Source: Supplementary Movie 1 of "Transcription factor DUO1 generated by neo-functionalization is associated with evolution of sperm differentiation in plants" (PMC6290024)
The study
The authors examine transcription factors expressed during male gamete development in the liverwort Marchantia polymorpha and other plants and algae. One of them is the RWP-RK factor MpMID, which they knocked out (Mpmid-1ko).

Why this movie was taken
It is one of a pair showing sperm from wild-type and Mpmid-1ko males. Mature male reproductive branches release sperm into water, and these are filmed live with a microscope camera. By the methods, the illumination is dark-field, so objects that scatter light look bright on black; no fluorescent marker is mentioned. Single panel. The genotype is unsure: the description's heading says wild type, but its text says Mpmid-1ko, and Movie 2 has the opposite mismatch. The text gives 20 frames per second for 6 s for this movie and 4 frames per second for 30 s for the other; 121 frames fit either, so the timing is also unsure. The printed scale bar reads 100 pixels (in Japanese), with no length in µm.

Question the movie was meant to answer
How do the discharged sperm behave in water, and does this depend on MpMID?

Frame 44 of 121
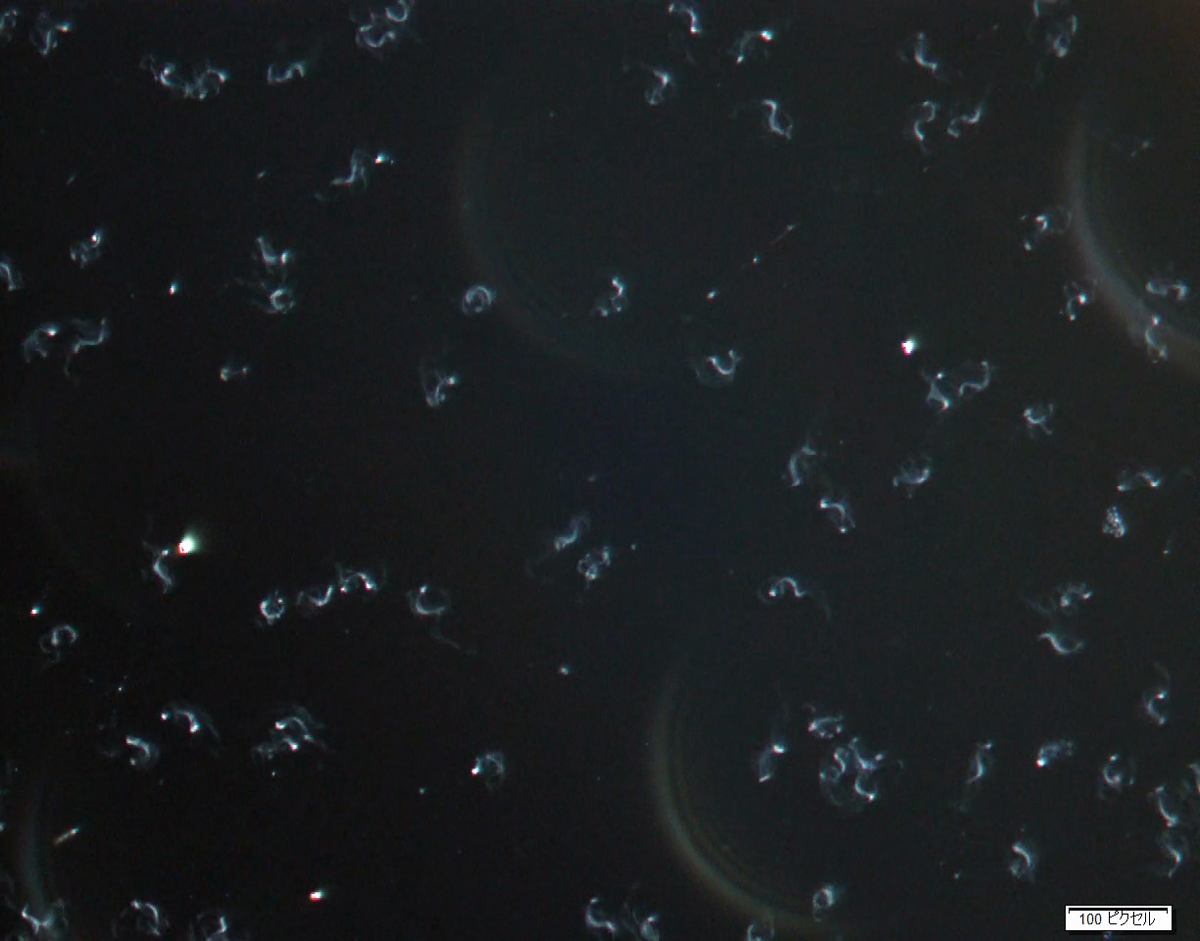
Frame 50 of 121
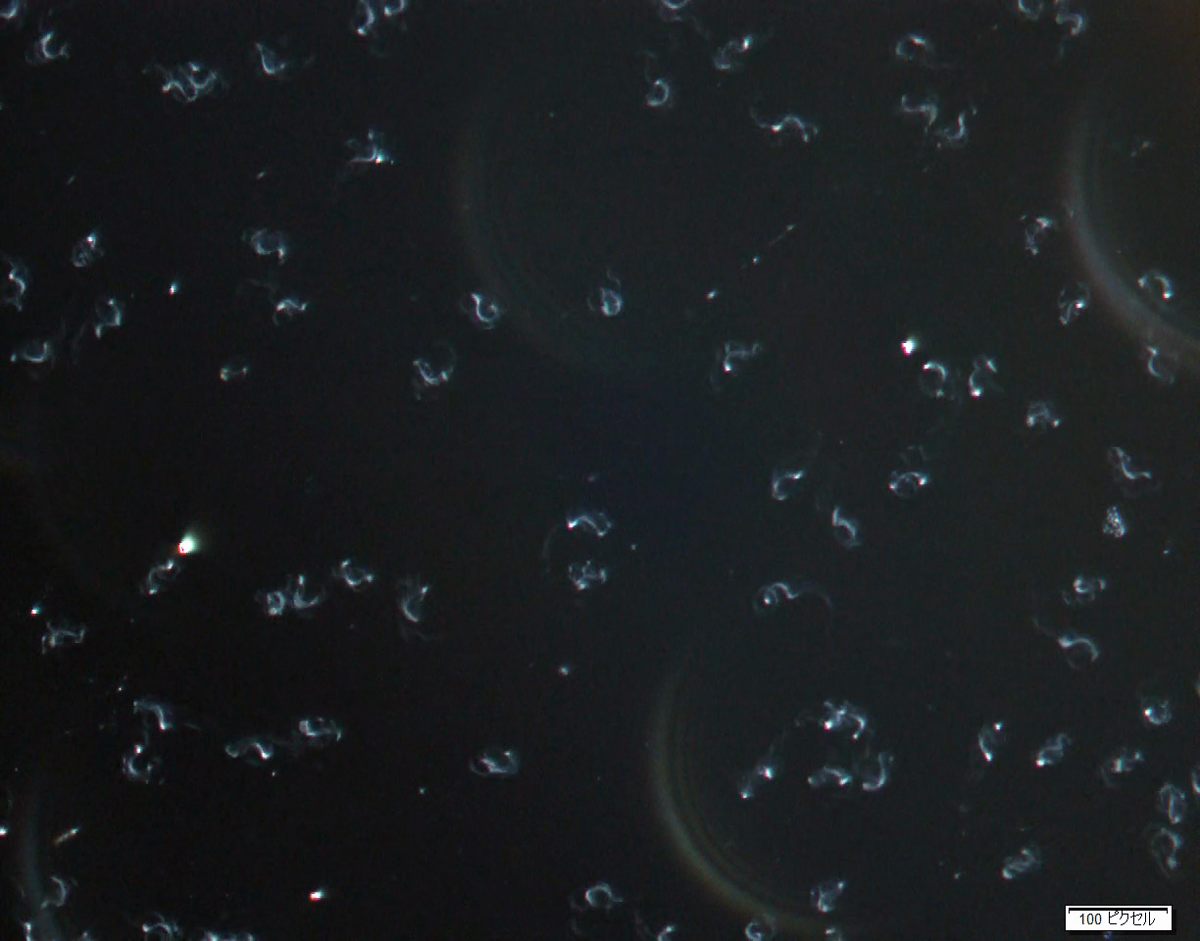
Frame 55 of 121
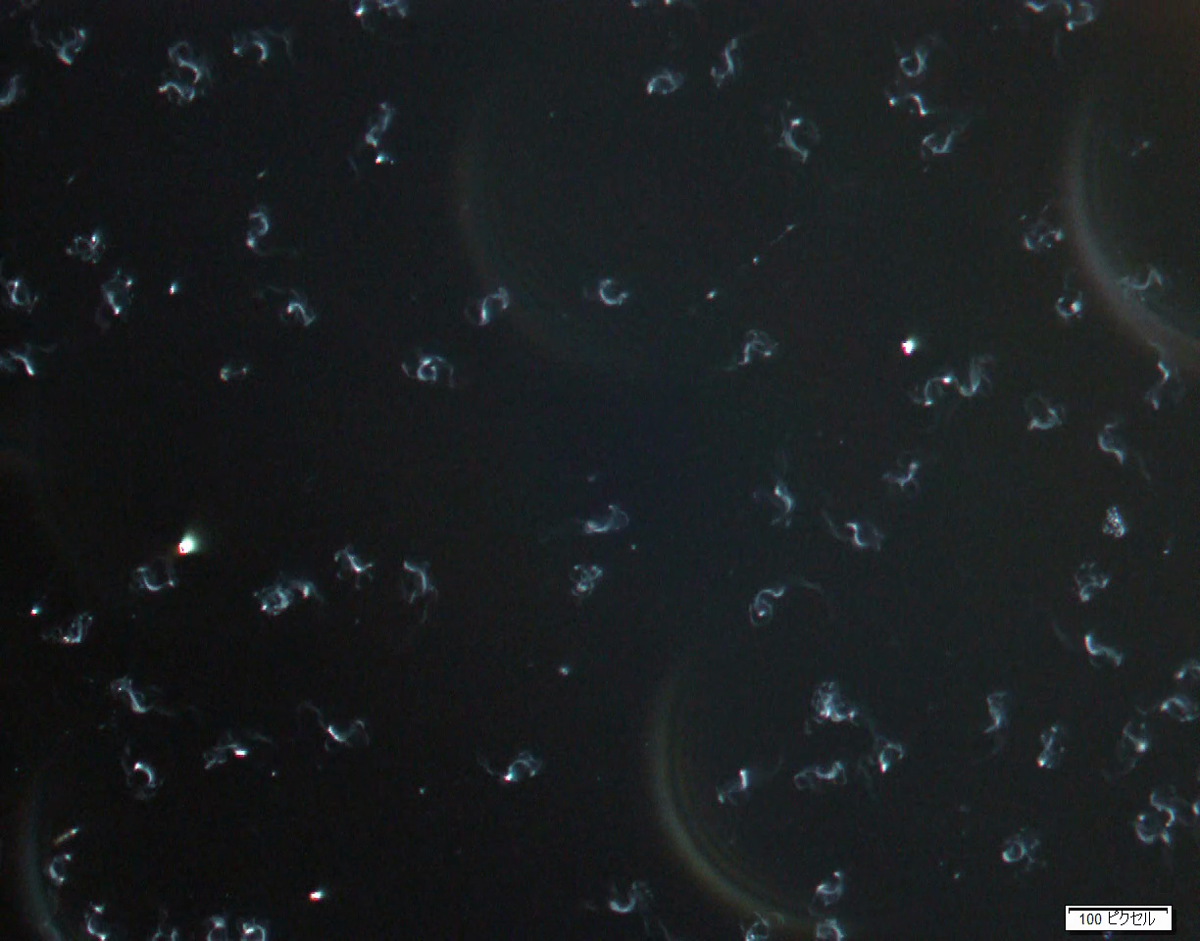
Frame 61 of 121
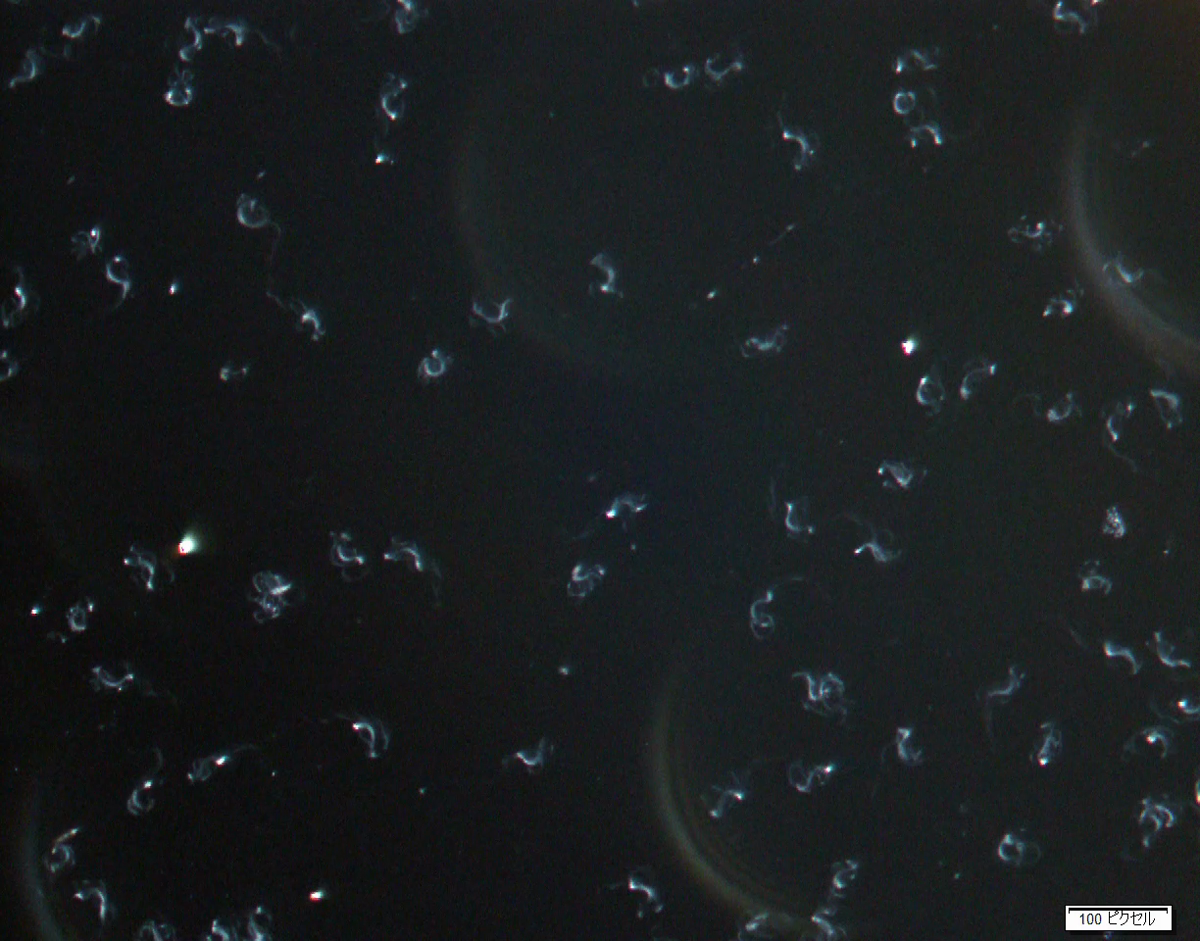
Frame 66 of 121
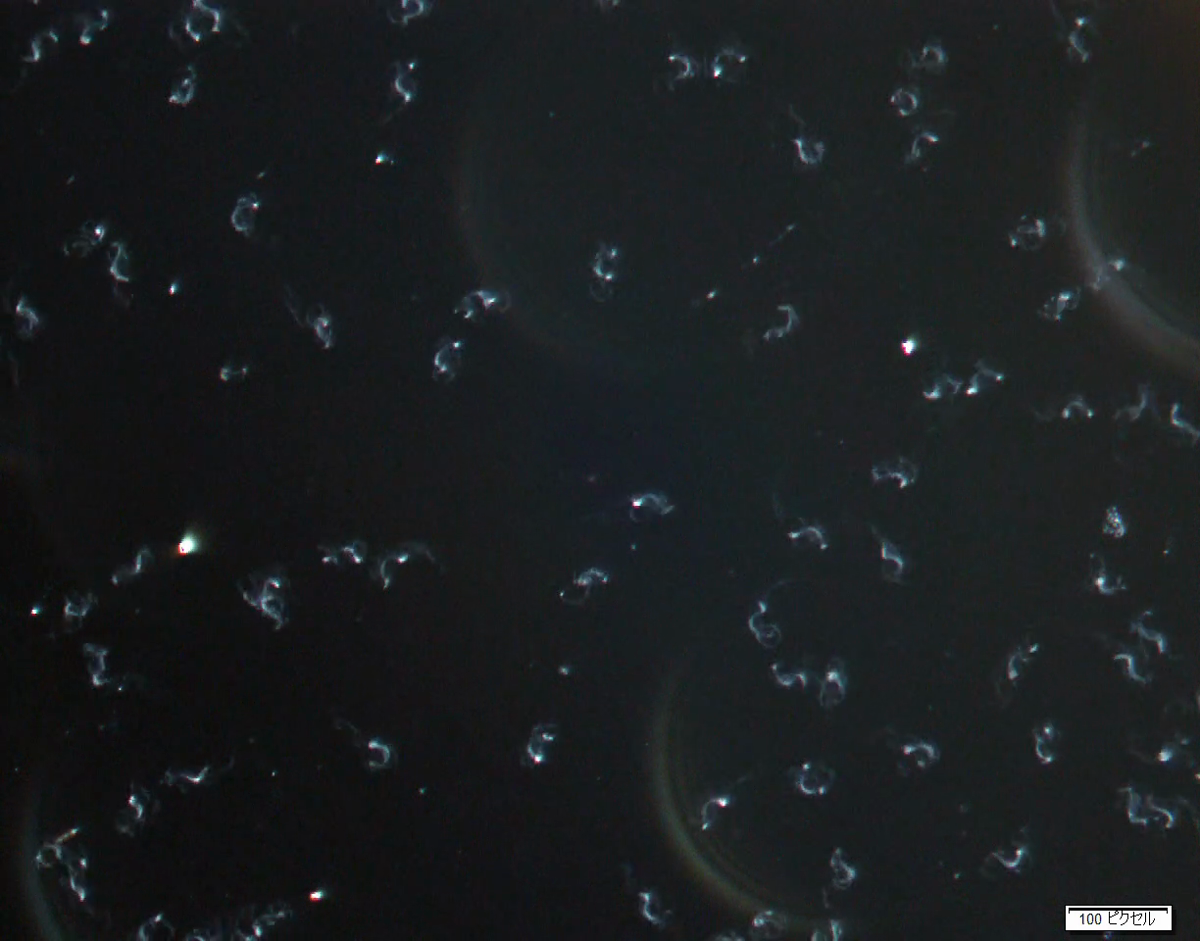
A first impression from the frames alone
One rolling sperm makes a long, nearly straight run that ends at the granular clump. Seen: linking the sampled close-ups, what looks like one sperm keeps a similar oblique heading from about frame 44-52, speeds up after about frame 60, trails a filament through frames 71-90 and reaches the clump about frames 97-103. By eye it covers several body lengths, while most neighbours turn or change course. My earlier notes described pieces of this run separately, so their repeated 'no shared heading' hid a persistent swimmer. Established: bryophyte sperm can be steered by attractants, and rolling tends to average out a lopsided beat and straighten the path. Inference: this may simply be a well-balanced rolling sperm that hit the clump by chance. A less likely option is that the clump (perhaps cell residue) releases something that biases heading. One cell cannot separate these.

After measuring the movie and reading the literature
A straight-swimming sperm meets debris by chance
One liverwort sperm swims an unusually straight line, bumps into a small clump of debris and swims on, and we could measure no pull of the clump on the other sperm.

Liverwort sperm are coiled cells that swim with two flagella. The first reader saw one sperm make a long straight run to a granular clump and thought chance more likely than attraction. Both points hold up, for one cell and one clump. The decisive experiment, with isolated clumps and inert beads, cannot be run on these files, so what follows limits attraction and does not exclude it.

The run is real. Close crops and a centroid tracker follow one sperm from about frame 22 to contact at about frames 98-101. Over frames 44-100 it is the straightest of 35 motile tracks (0.97, median 0.74), and over frames 22-96 the straightest of 27. In earlier and later windows one or two sperm are straighter. It does not speed up after frame 60; smoothed speed falls slightly from 5.2 to 4.7 pixels per frame. A wobble of about seven frames fits rolling, but the uncertain frame rate leaves aliasing open.

The clump is not the end of the journey. The sperm touches it, slows, slides round it and leaves by frame 121. A second sperm also touches and leaves, so two of two depart; a third comes near and turns back. Identity during the overlap is less secure.

Nor is there measurable pull. Within 200 pixels, 72 moving segments have no mean alignment with the clump, while the same test finds a synthetic 25% turn toward it. A small positive value within 120 pixels (24 segments) disappears without the focal cell. Among straight swimmers alone, the other six sperm near the clump show none (cosine -0.02). Two other debris items do score high, from four and seven sperm; with seven items tested I read that as chance. Movie 2 clumps show no positive bias.

Chance suffices. Twenty-nine distinct tracked sperm make straight runs in this movie, and 53% of random points have one passing within 45 pixels; the clump has one. At least two Movie 2 sperm make equally long straight runs into open water.

I therefore put a chance meeting at about 93% and attraction at about 3%. That rolling straightens the path is inference; the nearest paper I opened shows it in simulated animal sperm (PMC11809349). The source paper uses these movies to support mutant fertility and plots speeds in other lines (Fig. 3); Fig. 6 and Supplementary Figs 3 and 6 contain no paths. The conclusion does not depend on the contradictory genotype label. This is an ordinary result and scores low.

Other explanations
1. Attraction to the clump: about 3%. For: heading 42-78 degrees against bearing 54-61 over f44-84; small positive bias within 120 px. Against: a straight line chosen because it ends at a target gives the same; bias vanishes without this cell; 2 of 2 touching sperm leave; no positive bias at the Movie 2 clumps (200 px percentiles 0.66, 0.72, 0.35, 0.58). Its experimental test is missing.
2. Contact interaction (surface or flow effects slow and turn the cell at the clump): about 60% for the turn at f100-108; n=1, untested, and it does not explain the approach.
3. Joined tracks of different sperm: under 3% for f22-100, about 10-15% for f103-113.
4. Drift or flow: under 1%; debris is static and neighbours move in all directions.

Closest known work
Nearest opened: PMC11809349 (passages): simulations in which rotation turns even asymmetric beating into persistently progressive paths. Same: a spinning swimmer going straight. Differs: simulated single-flagellum sperm, no plant cell, no clump.
PMC6290024 (source, opened): Marchantia sperm speeds in Fig. 3a; no straightness.
PMC5424408 (opened): live moss sperm protocol; no path or attraction measurement in the part read.
PMC5159850 (passages): Marchantia sperm adenylyl cyclase; no steering data in the passages.
PMC7617974 (abstract opening only): rolling and helical swimming in Chlamydomonas.
Five searches for sperm paths or attraction in bryophytes and ferns gave no open paper on attraction to debris. Left as new: only the straightness figures for Marchantia sperm, an ordinary descriptive point.

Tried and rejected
A nearest-neighbour tracker fragmented tracks (403 tracks, 31 of 60+ frames) and was replaced by a centroid follower with a forward-backward check. Only about half the cells pass it in Movie 1 (27-37 of about 65), which favours isolated cells. Rejected: acceleration after f60; bias of all segments and of straight sperm to the clump; excess hits. Not followed up: item (235,372) has a negative score (-0.31, 3rd percentile); straight-sperm scores at Movie 2 clumps are negative but rest on 0, 1, 5 and 1 sperm, too few to read, and 0 of 16 straight sperm pass within 45 px of them (random sets mean 1.7). Density at three Movie 2 clumps is high (90th-94th percentile), but may be moving clump material; the fourth is zero. No um/s: length scale and frame rate unsure.

